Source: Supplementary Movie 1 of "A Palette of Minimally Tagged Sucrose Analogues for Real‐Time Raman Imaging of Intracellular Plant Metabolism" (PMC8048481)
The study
The authors make sucrose analogues carrying very small Raman tags and test them as probes for sucrose uptake and location in live cells, using yeast expressing plant sucrose transporters and tobacco BY-2 (BY2) cultured cells.

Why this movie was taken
It belongs to a competition experiment. Live BY2 cells were co-incubated with ordinary sucrose and compound 6, an alkyne-tagged sucrose; a companion movie shows compound 6 alone. Imaging is stimulated Raman scattering at 2116 cm-1, the alkyne peak, in a spectral region where cells give little background and native sucrose has no peak. Single panel in blue pseudo-colour; brighter means more signal at the alkyne wavenumber. The file has 13 frames. The caption gives 10 frames per second, but the real interval between frames is not stated, no clock is printed, and the scale of this movie is uncertain.

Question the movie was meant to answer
When ordinary sucrose is also present, where is the tagged sucrose signal found in and around the cells, and does it change over time?

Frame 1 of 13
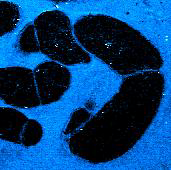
Tobacco BY-2 cells grow as short files of sister cells joined by shared cross walls, and each cell usually consists of a thin layer of cytoplasm around a large vacuole. They live on sucrose from the medium. Sugar diffuses easily through the porous wall, but the plasma membrane is the real barrier. In plant cells generally, sucrose crosses it through proton-coupled transporters, enters by endocytosis, or is first split by wall invertase so that hexose carriers can import the products. Here ordinary sucrose, invisible at 2116 cm-1, is present alongside alkyne-tagged compound 6. If the two share a carrier, the native sugar should slow entry of the tagged one.

At this point compound 6 is overwhelmingly extracellular: the medium gives strong alkyne signal right up to every cell, while the interiors stay near background. Thin lines of signal run along the cross walls between sister cells, which fits tagged sugar permeating the apoplast, although the wall itself could add some signal. The membranes therefore appear to be holding a steep gradient, but one frame cannot separate competition from simply too little time for uptake. The scattered bright specks inside cells could be probe in small compartments, absorbing organelles or detector noise; whether they persist or move will help decide.

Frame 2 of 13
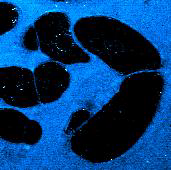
The cells still exclude compound 6: medium signal stops sharply at each cell boundary and the interiors stay near background, with no general rise that would indicate sugar filling the cytosol or vacuole. Whether native sucrose contributes to this cannot be judged here without the companion movie.

The specks are more informative. In the broad cell of the upper file they now form a loose arc around a dark, rounded region, and in the left cell of the pair below they are more numerous, while the cluster in the large upper-right cell has dimmed. This regional grouping makes pure detector noise unlikely and suggests small bodies in cytoplasm, perhaps around a nucleus, carried by streaming. They could be endosomes holding probe, or plastids or lipid bodies giving non-alkyne signal. The focal plane has shifted slightly, with one cross wall lost and an end cell smaller in section, so changing speck numbers are not evidence of uptake.

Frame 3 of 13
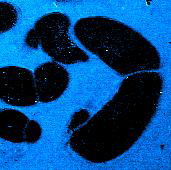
The plasma membranes are still holding compound 6 outside: the medium stays bright up to each cell while the large interiors stay near background, so no general filling has begun.

In the broad cell of the upper file, the arc of specks has given way to finer, dimmer grains through the mid-region and along one flank, while the end lobes stay dark. Grains also remain grouped in the large neighbouring cell. That distribution suggests organelle-rich cytoplasm between vacuolar spaces, but whether the grains hold tagged sugar is unresolved.

The section is again at a different depth. The wall beside the small end cell of the upper file survives only as a notch, the middle pair's cross wall has faded, and one reappears in the lower-left file. Specks have also vanished from the top-left cell and lie more peripherally in the left cell of the pair. My earlier appeal to streaming was therefore too strong, since refocusing could produce these rearrangements alone.

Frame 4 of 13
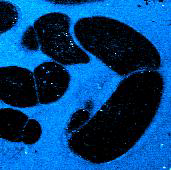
The cells have still not let compound 6 build up inside: vacuole-dominated interiors stay near background beside bright medium, with no graded rise inward from the plasma membrane.

The cross walls now give clearer evidence of the apoplast. The wall beside the end cell of the upper file is a complete line again, and the middle pair's wall runs unbroken from medium to medium, so tagged sugar probably permeates it. Its weaker signal fits a wall thinner than the focal volume. The large pair's wall has meanwhile become less distinct, so refocusing explains these changes better than sugar newly entering walls.

Specks have multiplied in the right cell of the middle pair, while its sister has lost its bright peripheral ones. Such opposite changes argue against shared, progressive uptake. Grains do persist through the middle of the broad cell and in its large neighbour, supporting real organelle-rich cytoplasm, but individual bodies cannot be followed and their alkyne content remains unproven.

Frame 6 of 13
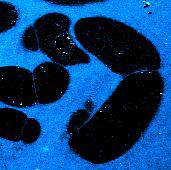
Compound 6 still has not filled the cells: their interiors remain near background, and the fine grain in the broad cell of the upper file and its large neighbour has thinned rather than built up. That is the opposite of progressive uptake, though a change of focal depth could also thin it.

In the broad cell, bright specks again curve around a dark, rounded region, in the same place as the early arc, while the specks themselves have changed. A fixed, speck-free body ringed by shifting ones is most likely the nucleus with organelles around it. In tobacco suspension cells plastids do cluster around the nucleus and along strands crossing the vacuole (PMC1190192). In the middle pair, specks first scatter through the left cell and then lie mainly along its margin, while the right cell keeps only a few, near its edge. Those positions fit the thin cortical cytoplasm outside a large vacuole, but streaming and refocusing remain inseparable.

I earlier said no bodies could be followed; one speck in the large upper-right cell does recur at nearly the same place, so it is probably a real, slow-moving body of unknown content. The cross walls stay visible but fainter or beaded, with no sign of leakage into adjoining cells.

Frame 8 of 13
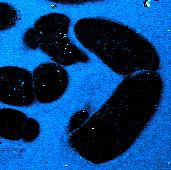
The cells still keep compound 6 in the medium and walls: no interior brightens generally and no signal grades inward from a membrane, so bulk uptake remains below what this imaging can show, with or without competition from native sucrose.

A few bodies now persist between neighbouring frames. One speck deep in the large lower cell, one in the small cell beside it and a short doublet in the right cell of the middle pair stay nearly in place, while most others rearrange. This fits a mix of lingering and streaming organelles, but identity and probe content remain unknown. In the middle pair, specks have moved from the margin into the interior profile, so my cortical placement was too narrow; strands crossing the vacuole could also carry them. Fine grain has returned in the large upper cell, weakening its earlier thinning as a trend.

The small cell's wall now reaches the medium at its outer end, while the upper end cell's has vanished: again probably refocusing, not apoplastic filling.

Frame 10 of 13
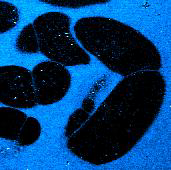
The cells still keep compound 6 in the medium and apoplast: their interiors remain near background, with no gradient inward from any membrane. Almost every profile is wider, by about 7-13% in area in one frame for the cells that can be outlined, and the end cell of the upper file is again a full section behind a complete cross wall. Such a coordinated change, with another cell coming into the section, fits a new depth rather than swelling or growth.

That depth shows where the specks can live. Beyond the small cell beside the large lower cell, the faint smudge present since the start has sharpened into a small rounded profile, and a mottled strip has appeared beyond it. This is probably a further cell of that branch that lay just out of the section, its far part now grazed at the surface. The strip mixes dark grains with bright specks, as organelle-rich cortical cytoplasm might, and the top-left cell again has specks along its margin. Mixed brightness makes absorbing or scattering organelles as plausible as loaded endosomes.

The deep speck I called lingering in the large lower cell was already gone one frame later, whereas the broad cell keeps a cluster on the same flank, so organelle regions persist better than individual bodies.

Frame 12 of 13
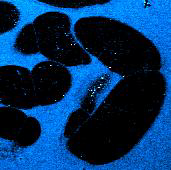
The cells still hold compound 6 outside: the large interiors stay near background and none shows signal spreading inward from its membrane.

The most telling change is in the further cell of the lower branch. Its mottled strip has widened, darkened and joined the small rounded profile, supporting a single elongated cell now cut slightly deeper. Bright specks crowd this shallow section while the deep section of the large lower cell is nearly free of them, as expected if organelles lie in thin cortical cytoplasm outside a big vacuole. In the right cell of the middle pair, specks have also gone from the interior to the margin.

Many specks look brighter than the medium. Endosomes simply enclosing medium should not exceed it, so these bodies either concentrate probe or, perhaps more likely, give non-alkyne signal from pigment or lipid. That weakens my simple endosome explanation. The cross walls of the middle and large pairs have faded to about half or less of their earlier contrast, although the cell sections themselves have grown by only 2-4%. A tilted wall leaving focus is possible, but less tagged sugar held in the shared wall cannot be excluded.

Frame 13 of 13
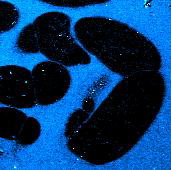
The cells end the movie as they began: compound 6 remains in the medium and apoplast, and their interiors stay near background. The cross walls of the middle and large pairs remain barely visible, whereas the seam where the middle pair touches the broad cell and the wall beside the small lower cell show as lines. Tagged sugar therefore probably still permeates some narrow wall spaces without crossing the membranes in visible amounts. In the broad cell, fine grain and a few bright specks still surround the same dark centre, as expected for organelles held around a nucleus.

The further cell of the lower branch argues against the specks being a growing store of probe. Its mottled strip has paled toward the medium, and the rounded profile is again nearly separate, so the section there has probably moved back toward the surface; whether this is one cell or two is less certain than I suggested. Specks have dwindled there and left the right middle cell's outer margin, while its sister now has several bright ones. Refocusing and streaming could both contribute.

Transport block, slow uptake and amounts below detection all remain possible, and these frames alone cannot attribute the exclusion to native sucrose.

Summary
BY-2 cells take sugar from the medium across a porous wall and then a selective plasma membrane. Tobacco cells do take up labelled sucrose (PMC5701941); in plants it crosses by proton-coupled carriers or endocytosis, or is first split by wall invertase. From frame 1 to frame 13 (real interval unknown), compound 6 gave strong signal in the medium, up to each cell's edge. The large interiors, probably mostly vacuole, averaged under a tenth of the medium's signal in every frame, usually under 5%, with no rising trend and no gradient inward from the membrane. Cross walls gave thin lines, clearest in frames 1-2, consistent with tagged sugar permeating the apoplast; most faded later, and frame 13 shows the middle pair's wall only faintly. Small bright bodies rearranged throughout, but in the broad cell they kept returning to a ring around one fixed dark region, probably the nucleus. Sections narrowed in frames 3 and 8-9 and widened together in frame 10, most likely through shifting focus. In frame 10 a cell seen until then as a smudge beside the small lower cell came into section.

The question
With ordinary sucrose present, tagged sucrose is found mainly outside the cells and probably in walls, and no cell fills over the 13 frames. The movie answers location and lack of bulk change well, but small-scale uptake only partly: specks could contain probe or give non-alkyne signal, and signal below a few percent of the medium is lost near the display's black level. It cannot show that native sucrose causes the exclusion. The companion movie (taken to be compound 6 alone; which film is which rests on file order) makes that harder. Three of its five main cells also stay dark through 21 frames. The other two fill evenly to about the medium's level, one already partly filled at the start, the other dark through frame 17 and full by frame 19, as its protoplast pulls away from its outline. Such abrupt, all-or-none filling looks like membrane failure rather than transport. No cell here does this, but with so few cells that difference is not evidence of competition. Slow uptake, dilution below detection or poor transport of compound 6 would look the same.

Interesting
First, specks ring the dark centre of the broad cell (clearest in frames 2 and 6), about twelve times denser there than elsewhere in that cell, and often exceed the medium's signal. Plastids cluster around the nucleus in tobacco suspension cells (PMC1190192), and similar rings appear in the companion movie, where bodies in a filled cell show paired bright and dark edges. That favours scattering or other non-alkyne signal over stored probe. A perinuclear position is likely; identity is not settled. Off-resonance imaging, a no-probe control and a nuclear stain would test it.

Second, the large lower cell shows few specks, while the broad cell and the shallow profile (frames 10-13) show many. Cells may differ in vacuolation or cytoplasmic activity, but section depth could explain this; my confidence is low to moderate. Z-stacks with nuclear, vacuolar and cytoplasmic markers would test it.

Third, cross walls fade while the medium stays bright: the large pair's wall contrast falls from about 35-45% of the medium in frames 1-2 to about 6% in frame 13. Refocusing must contribute, but walls fade again between frames 10 and 13, when cell sections hardly change. Tilted walls leaving focus, cells pressing closer together or less sugar in the wall are all possible. The dimming is clear, its cause uncertain. Repeated z-stacks, off-resonance imaging and probe washout would distinguish these.

